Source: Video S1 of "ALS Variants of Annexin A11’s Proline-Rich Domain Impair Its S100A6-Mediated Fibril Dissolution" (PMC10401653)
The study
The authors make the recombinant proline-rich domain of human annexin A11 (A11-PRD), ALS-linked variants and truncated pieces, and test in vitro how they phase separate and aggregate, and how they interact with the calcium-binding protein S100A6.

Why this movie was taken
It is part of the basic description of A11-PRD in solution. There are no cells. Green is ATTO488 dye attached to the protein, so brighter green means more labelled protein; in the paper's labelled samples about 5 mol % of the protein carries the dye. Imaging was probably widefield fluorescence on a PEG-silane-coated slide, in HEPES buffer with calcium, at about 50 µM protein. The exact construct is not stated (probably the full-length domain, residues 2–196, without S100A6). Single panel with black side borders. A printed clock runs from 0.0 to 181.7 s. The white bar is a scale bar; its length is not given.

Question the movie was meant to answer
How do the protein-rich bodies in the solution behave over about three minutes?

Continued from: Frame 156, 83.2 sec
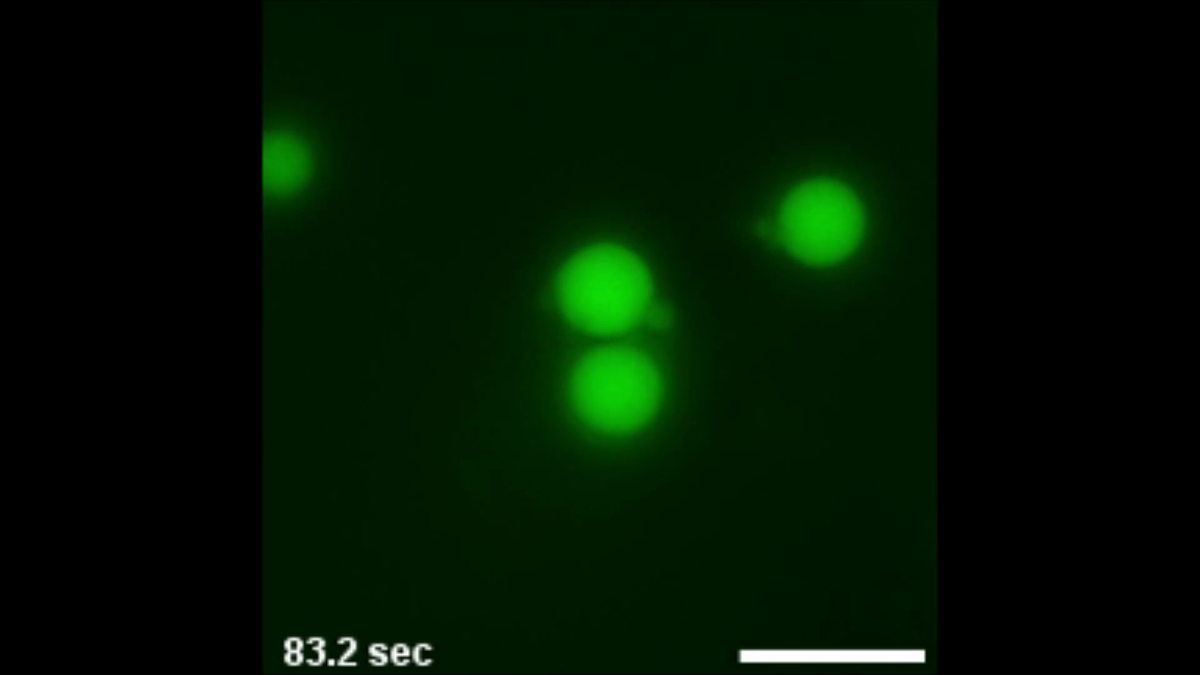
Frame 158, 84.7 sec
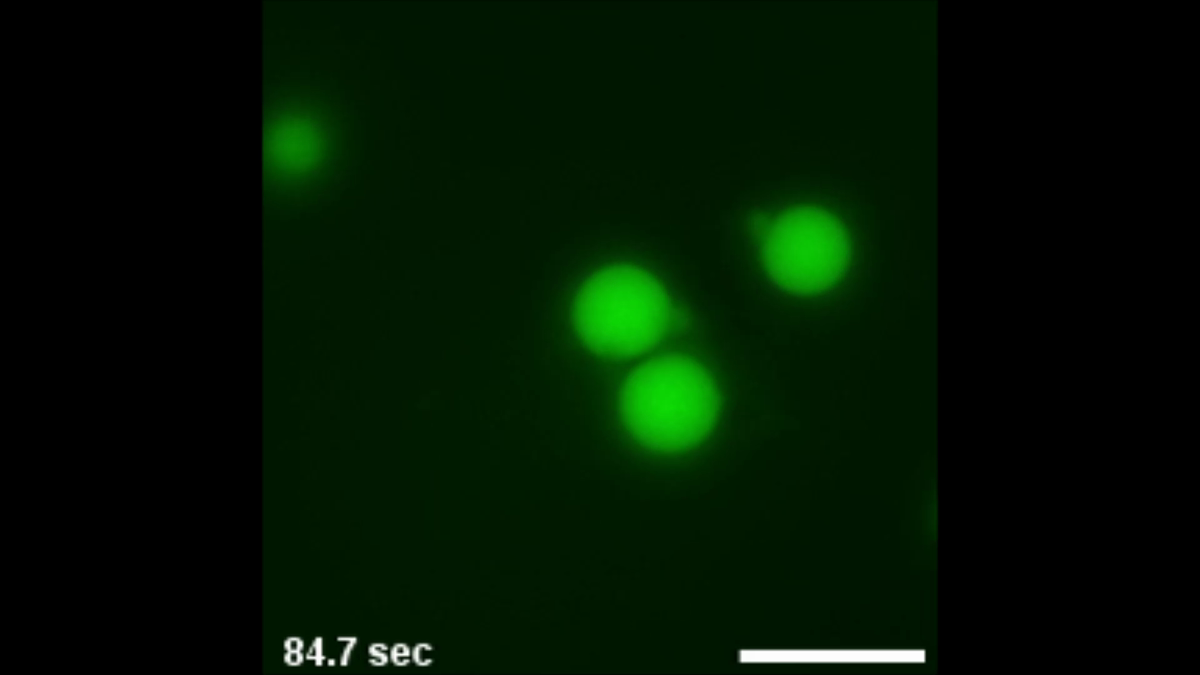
The A11-PRD droplets in the central pair are still unfused about ten seconds after the last merger, and they still turn as one stiff unit. Their axis swings by about 20 degrees, almost all within the last 0.8 s, at nearly constant spacing, while the small body on the upper droplet turns by a similar angle. If the droplets are fluid, a link that carries rotation without merging them probably lies at their surfaces: weak adhesion across a buffer film, or small bodies wedged between them.

The isolated droplet's companion moves around its edge by some 40 degrees in the opposite sense, so one shared rotation cannot explain both; local thermal motion is likelier. That droplet has reversed and now approaches the pair, but remains well separated.

The lower droplet looks nearly 10% wider as its rim sharpens, with no droplet joining it. Focus therefore shifts apparent volume considerably, so the earlier volume matches are only rough; the oval that became round remains the stronger evidence for fusion.

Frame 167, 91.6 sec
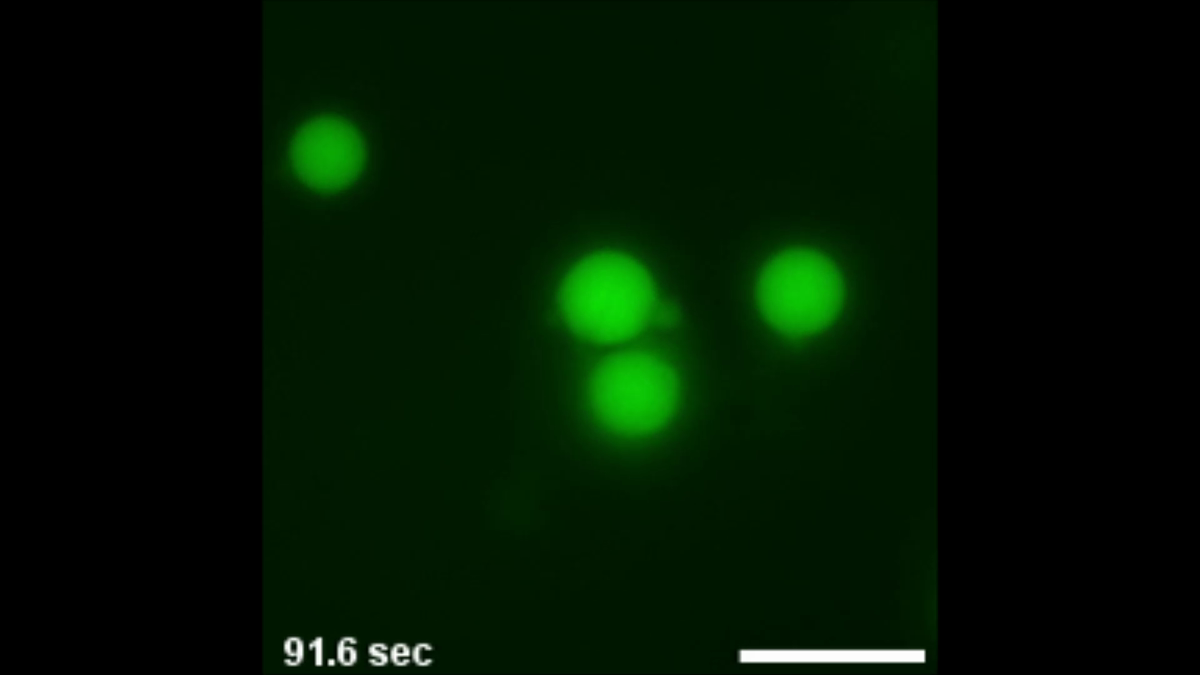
The A11-PRD droplets keep tumbling without fusing, and the central pair now tilts out of the focal plane. By 87.0 s the lower droplet blurs and dims while the upper stays sharp; their apparent spacing shrinks by about 10% and their gap is hard to see. By 91.6 s the lower droplet sharpens and the gap and most of the spacing return, so this is probably a linked pair tipping in depth, not a merger. Their axis ends about 10 degrees round, and the small body turns with it, so they have stayed joined but unfused for about 17 s.

The isolated droplet's companion travels over 100 degrees round its edge, ending beneath it. It goes mostly one way, opposite to the pair's net turn, but steps back by about 20 degrees at 87.8 s. Such a biased walk fits thermal rotation or sliding as well as slow local flow or rolling. That droplet ends no closer to the pair.

A smaller droplet comes into focus with a sharp rim yet looks dimmer than the large ones, supporting brightness as mainly thickness.

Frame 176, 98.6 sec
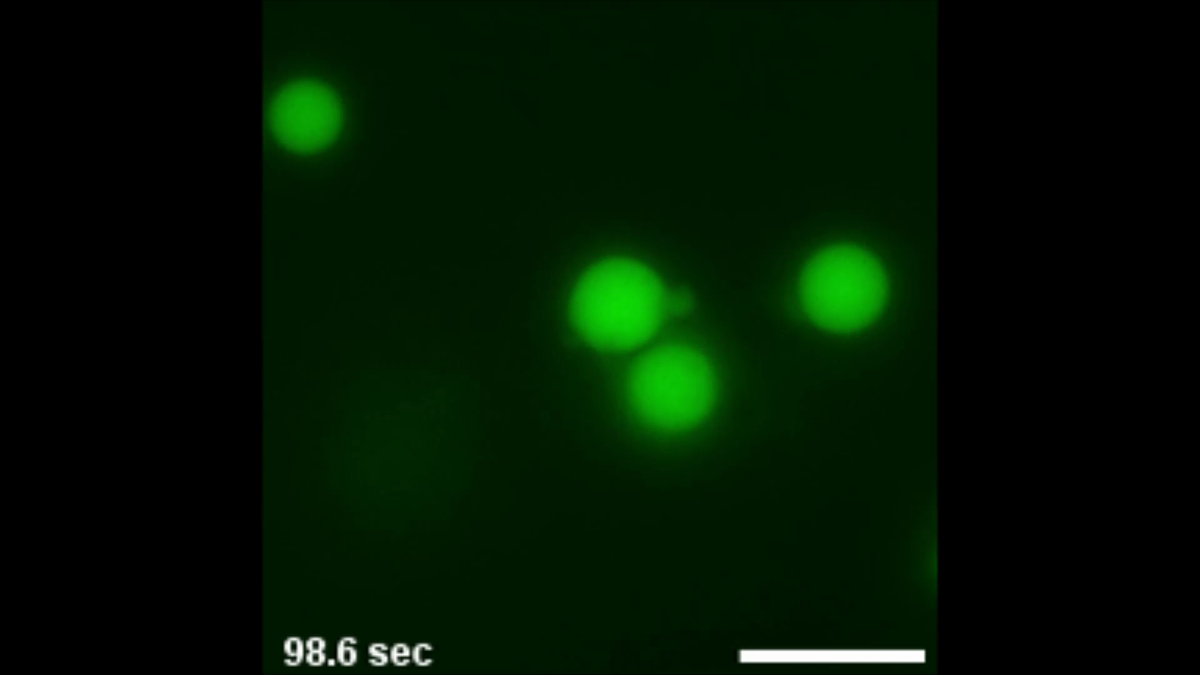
The A11-PRD droplets rock and wander but do not fuse, so the pause has lasted about 24 s. The central pair's axis swings by roughly 10 degrees, returns by 94.7 s, then swings about 17 degrees by 97.8 s. The small body follows each turn at nearly constant spacing. This reversal again fits thermal rotation of a stiff cluster better than steady flow, while the lower droplet's dimming at 93.9 s fits tilting in depth.

The small body has probably stayed unmerged for about a minute. Equally fluid droplets of that size should round up faster once joined, so a stable buffer film or a less fluid body remains likelier than slow flow.

The isolated droplet moves away, returns and leaves again. Its companion turns back: from beneath the droplet it retraces about 60 degrees to the side facing the central pair, then blurs. That reversal argues against steady rolling and for random turning or sliding. The distant smaller droplet also seems to carry a tiny body, so such attachments may be common. Two other droplets appear briefly at the edge, with no fusion visible.

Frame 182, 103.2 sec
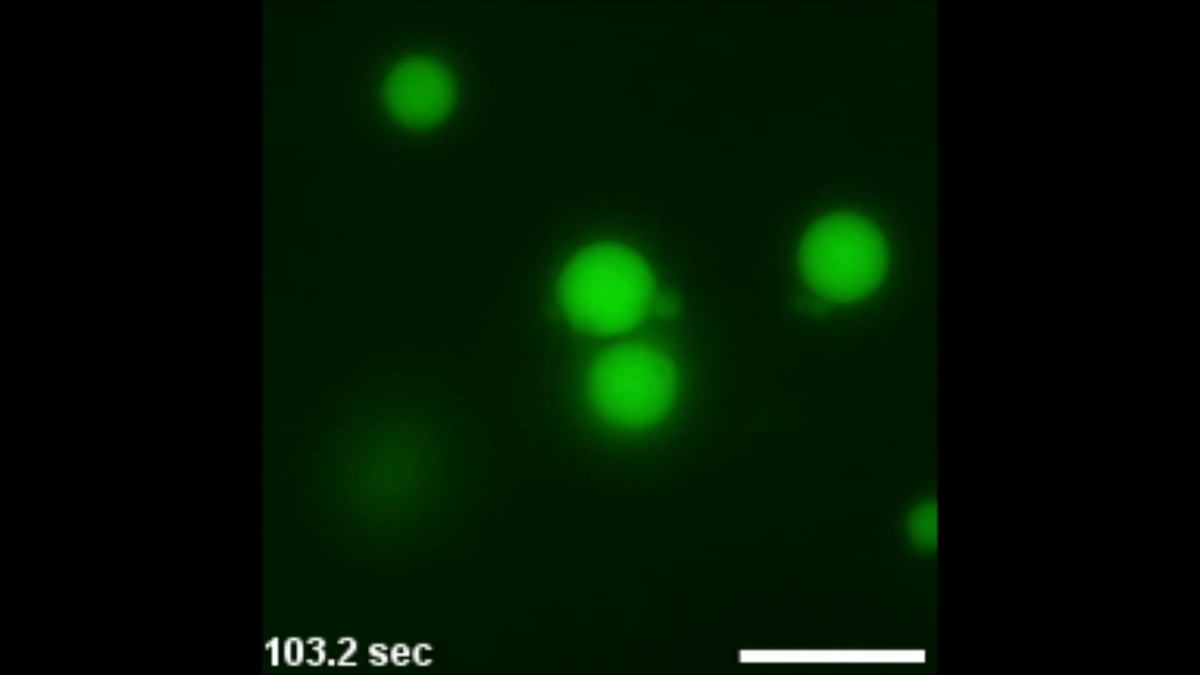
The A11-PRD droplets still do not fuse, extending the pause to about 28 s, and the central cluster keeps turning as one rigid unit. Its axis rotates by roughly 18 degrees, mostly after 100.9 s, at unchanged spacing. The small body and the fainter one opposite it on the upper droplet turn by similar amounts. This supports the fainter body as a real attachment and suggests that the contacts resist sliding. A freely slipping buffer film should let the droplets roll past one another, so adhesive contacts or hidden spacers are likelier. The visible small body does not seem to reach the lower droplet, so it is probably not the spacer.

The distant smaller droplet drifts more than one diameter toward the cluster, while the cluster shifts slightly the other way, so no single shared flow explains both. The isolated droplet's two-lobed companion reappears on its lower flank, some 40 degrees back toward its underside, so its motion again looks random. Elsewhere, one blurred droplet briefly nears focus and another enters at the edge.

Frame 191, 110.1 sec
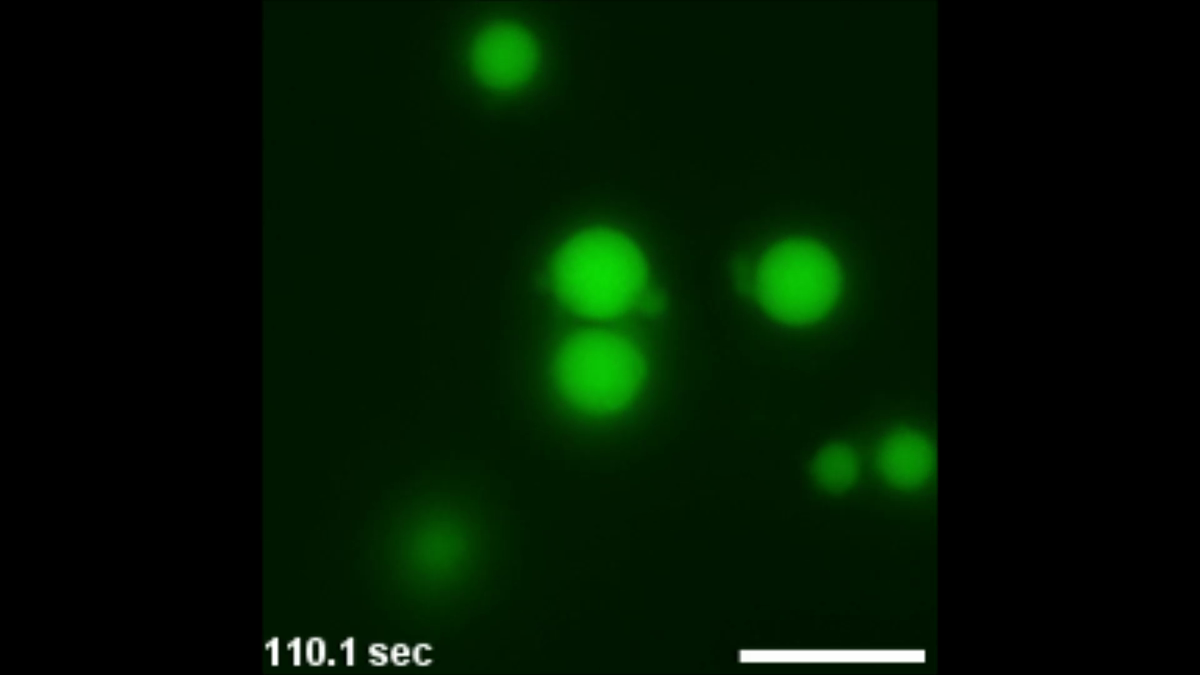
The A11-PRD droplets still do not fuse, so the pause reaches about 35 s. The central pair swings by about 14 degrees, mostly returns by 107.8 s, then swings back at nearly constant spacing. The upper droplet's small body ends turned by the same angle, which again fits a rigid cluster rocking thermally.

The isolated droplet's companion behaves differently. It swings some 80 degrees around the edge by 105.5 s, mostly in under two seconds, then partly reverses, so it keeps changing direction. A large droplet should turn slowly by thermal motion, so the body may be sliding over a mobile contact, though rotation out of the focal plane could exaggerate its swing.

Two smaller droplets enter together and keep a clear gap for about five seconds, too briefly to show a link. The distant smaller droplet shows a speck beside it when it blurs at 103.9 s, supporting an attached body there too.

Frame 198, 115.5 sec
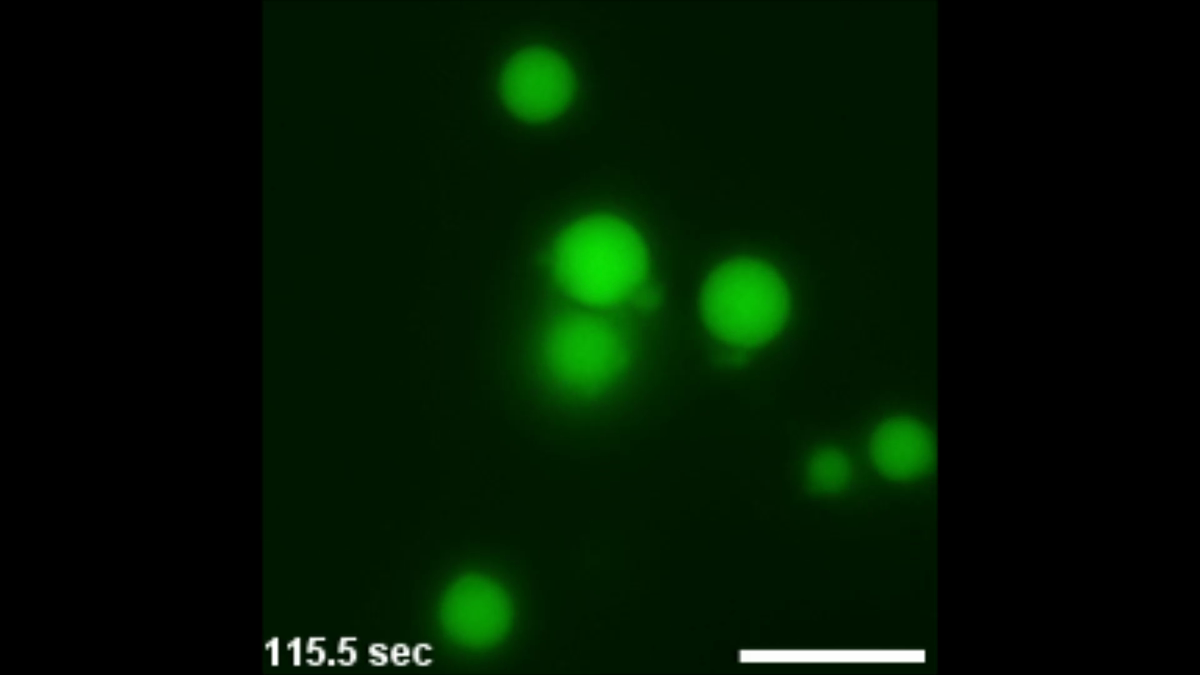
The A11-PRD droplets still do not fuse, so the pause reaches about 41 s, but the two smaller droplets that entered together now appear linked. Their axis swings by nearly 60 degrees by 113.2 s and about 50 degrees back by 115.5 s, while their spacing varies by only about 15%; first one then the other blurs as they tip through focus. The previous note found no link, but chance neighbours should not keep such spacing. Their clear gap suggests an unresolved spacer, perhaps tiny protein-rich bodies, better than a thin buffer film alone.

The distant smaller droplet briefly trails a faint, thin string of material, strengthening the case that such attachments are common. They could be tiny droplets or less fluid aggregate.

The central pair turns about 10 degrees with its attached bodies, while its lower member blurs and tilts out of focus. The isolated droplet roughly halves its gap to the pair; its companion vanishes, then reappears beneath it, so its path is unknown. The faint blur elsewhere sharpens into an existing round droplet.

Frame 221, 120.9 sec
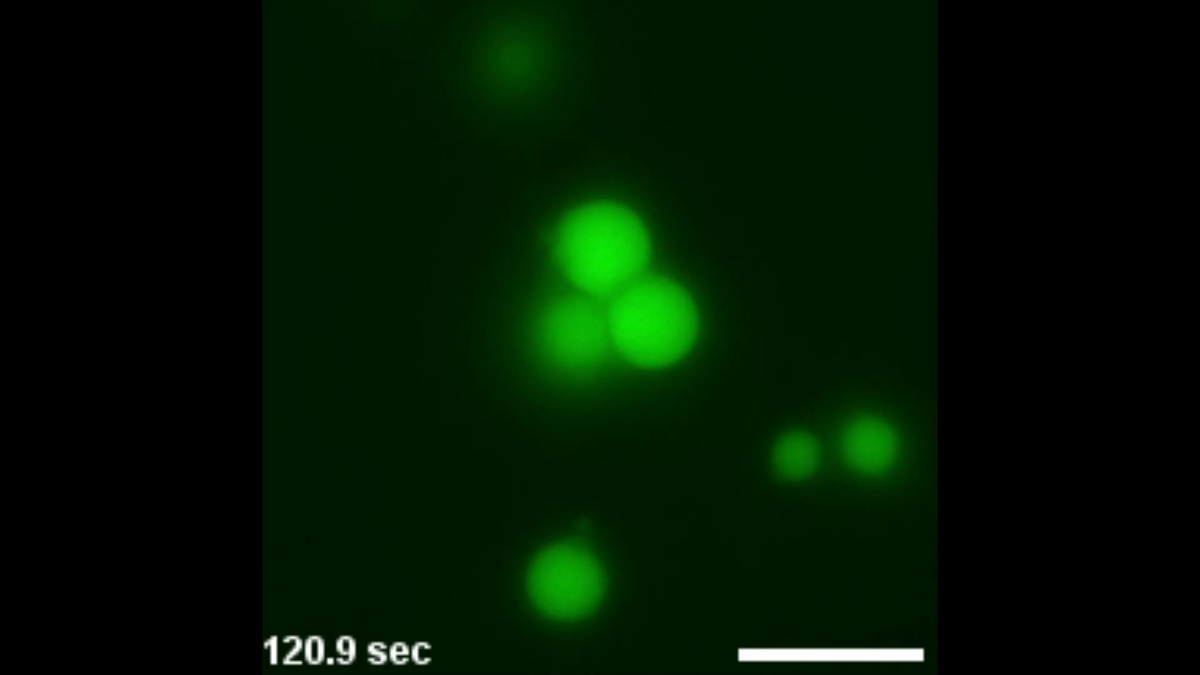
The A11-PRD droplets gather into a tight group of three, yet no fusion is visible, about 46 s after the last clear merger. The isolated droplet holds its distance until 118.6 s, then closes about half a diameter within a second and moves into the groove between the central pair by 120.9 s. This fits a chance approach followed by weak attraction, since the groove offers contact with both neighbours, though flow could also carry it in.

Both tiny companions, the upper droplet's and the newcomer's, lie in the closing gap at 120.1 s, then are lost from view. They may be the first contacts, or spacers delaying merger. The newcomer keeps its diameter as it brightens, probably because light from the blurred lower droplet overlaps it, so neither contact nor added protein is shown.

The smaller linked pair rocks again with its gap nearly unchanged, supporting the link. A third droplet carries a short string of specks, so attachments again look common.

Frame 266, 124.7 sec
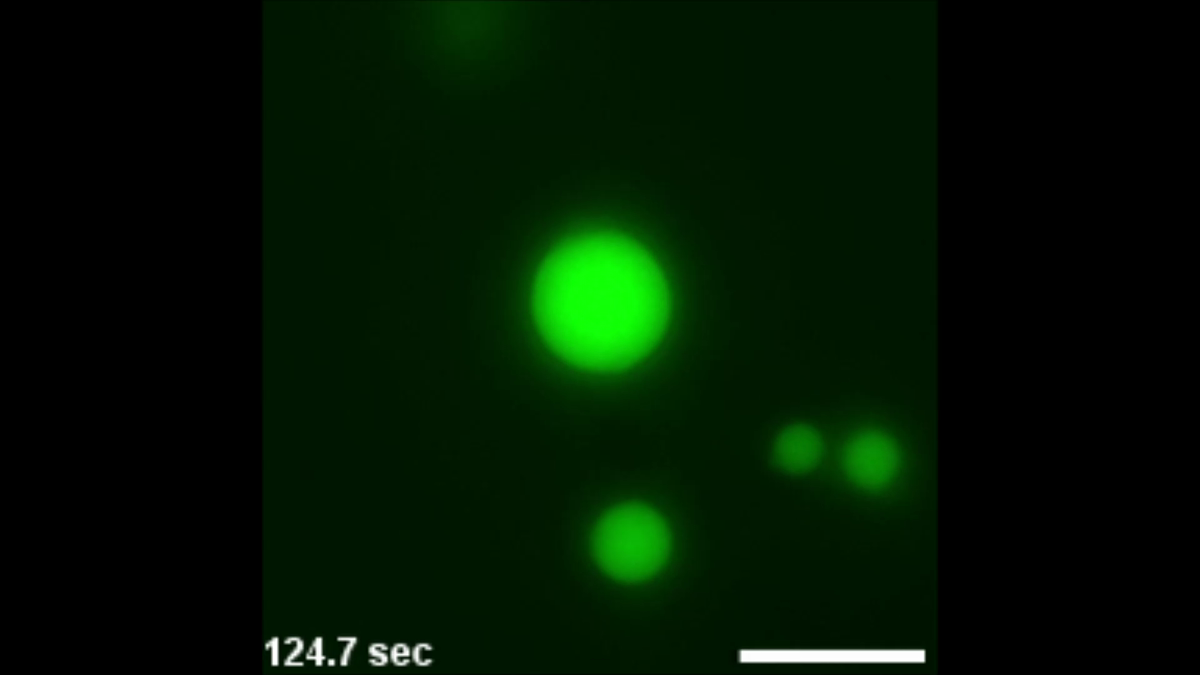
The A11-PRD droplets end the long pause with two fusions in quick succession, the clearest evidence yet that their dense phase flows. By 121.7 s the newcomer and the lower droplet have become one smooth oval, with the upper droplet still behind a dark gap. By 122.4 s it has joined too, giving a pear shape that is slightly elongated at 123.2 s and nearly round by 124.0 s. The final diameter is within about 3% of that expected from all three volumes combined. The elongation fades with a time constant of about 0.6–0.8 s, as expected when surface tension works against viscosity.

The long-lived pair lasted some 47 s, yet the newcomer merged within about a second of settling in. The first fusion probably moved surfaces and squeezed out or disrupted the remaining barrier, letting the second follow.

The fainter body on the upper droplet's flank persists until 122.4 s, then is lost; absorption and defocus are both possible. The smaller linked pair rocks but keeps its gap.

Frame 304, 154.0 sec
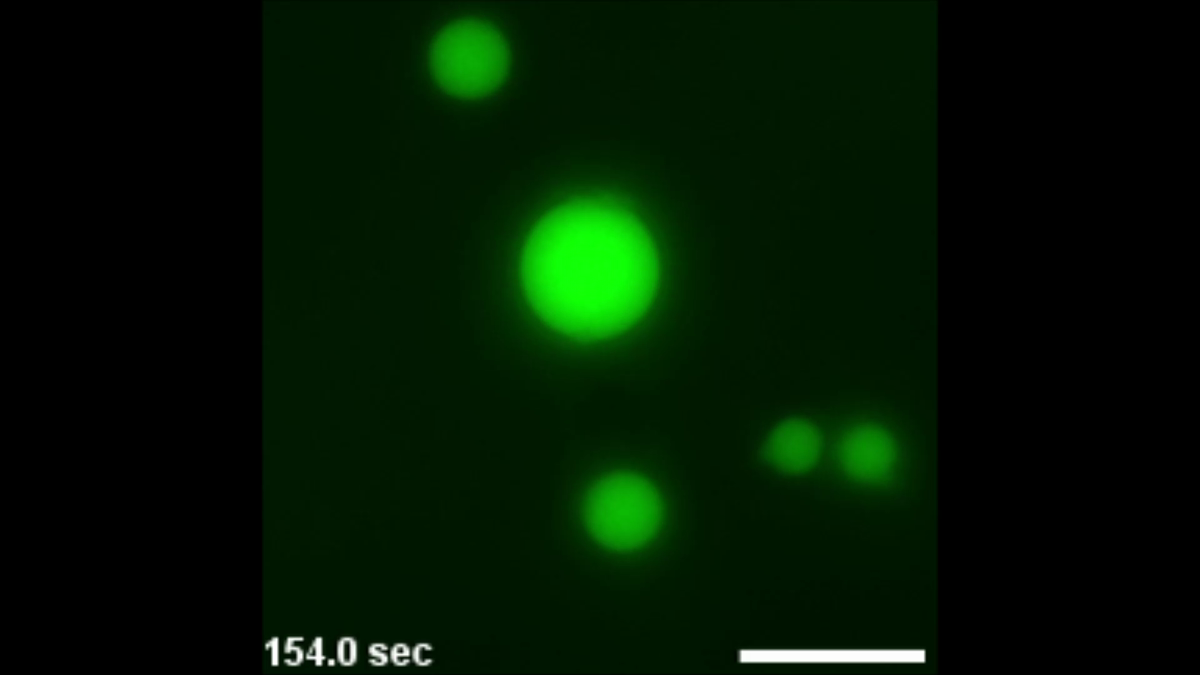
The A11-PRD droplets are still fluid, but now only tiny droplets merge. One touches the small pair's smaller member at 139.4 s and is gone by 140.1 s, leaving that member about 10% wider and nearly a fifth brighter in total. Another reaches the lower droplet at 147.0–147.8 s and is gone by 148.6 s; the host stays about 4% wider. Both gains match a tiny droplet's own protein and persist, so absorption is far likelier than defocus. Bodies of similar size on the outer flanks of both pair members do not merge, so those attachments are probably less fluid, or shielded.

The three-droplet product stays round and keeps its diameter for 29 s. A small bump shows on its upper flank at 125.5 s and bumps come and go later, so not all attached material need have dissolved in.

The lower droplet almost stops wandering from about 128 s, and the small pair rocks by about 15 degrees around its nearly fixed smaller member, its gap still open after nearly 50 s. Both droplets have probably stuck to the slide. No droplet visibly shrinks, so coarsening still comes from fusion, not protein passing through the dilute phase. Another droplet, briefly carrying a speck, drifts in and nears the large product, still across a wide gap.

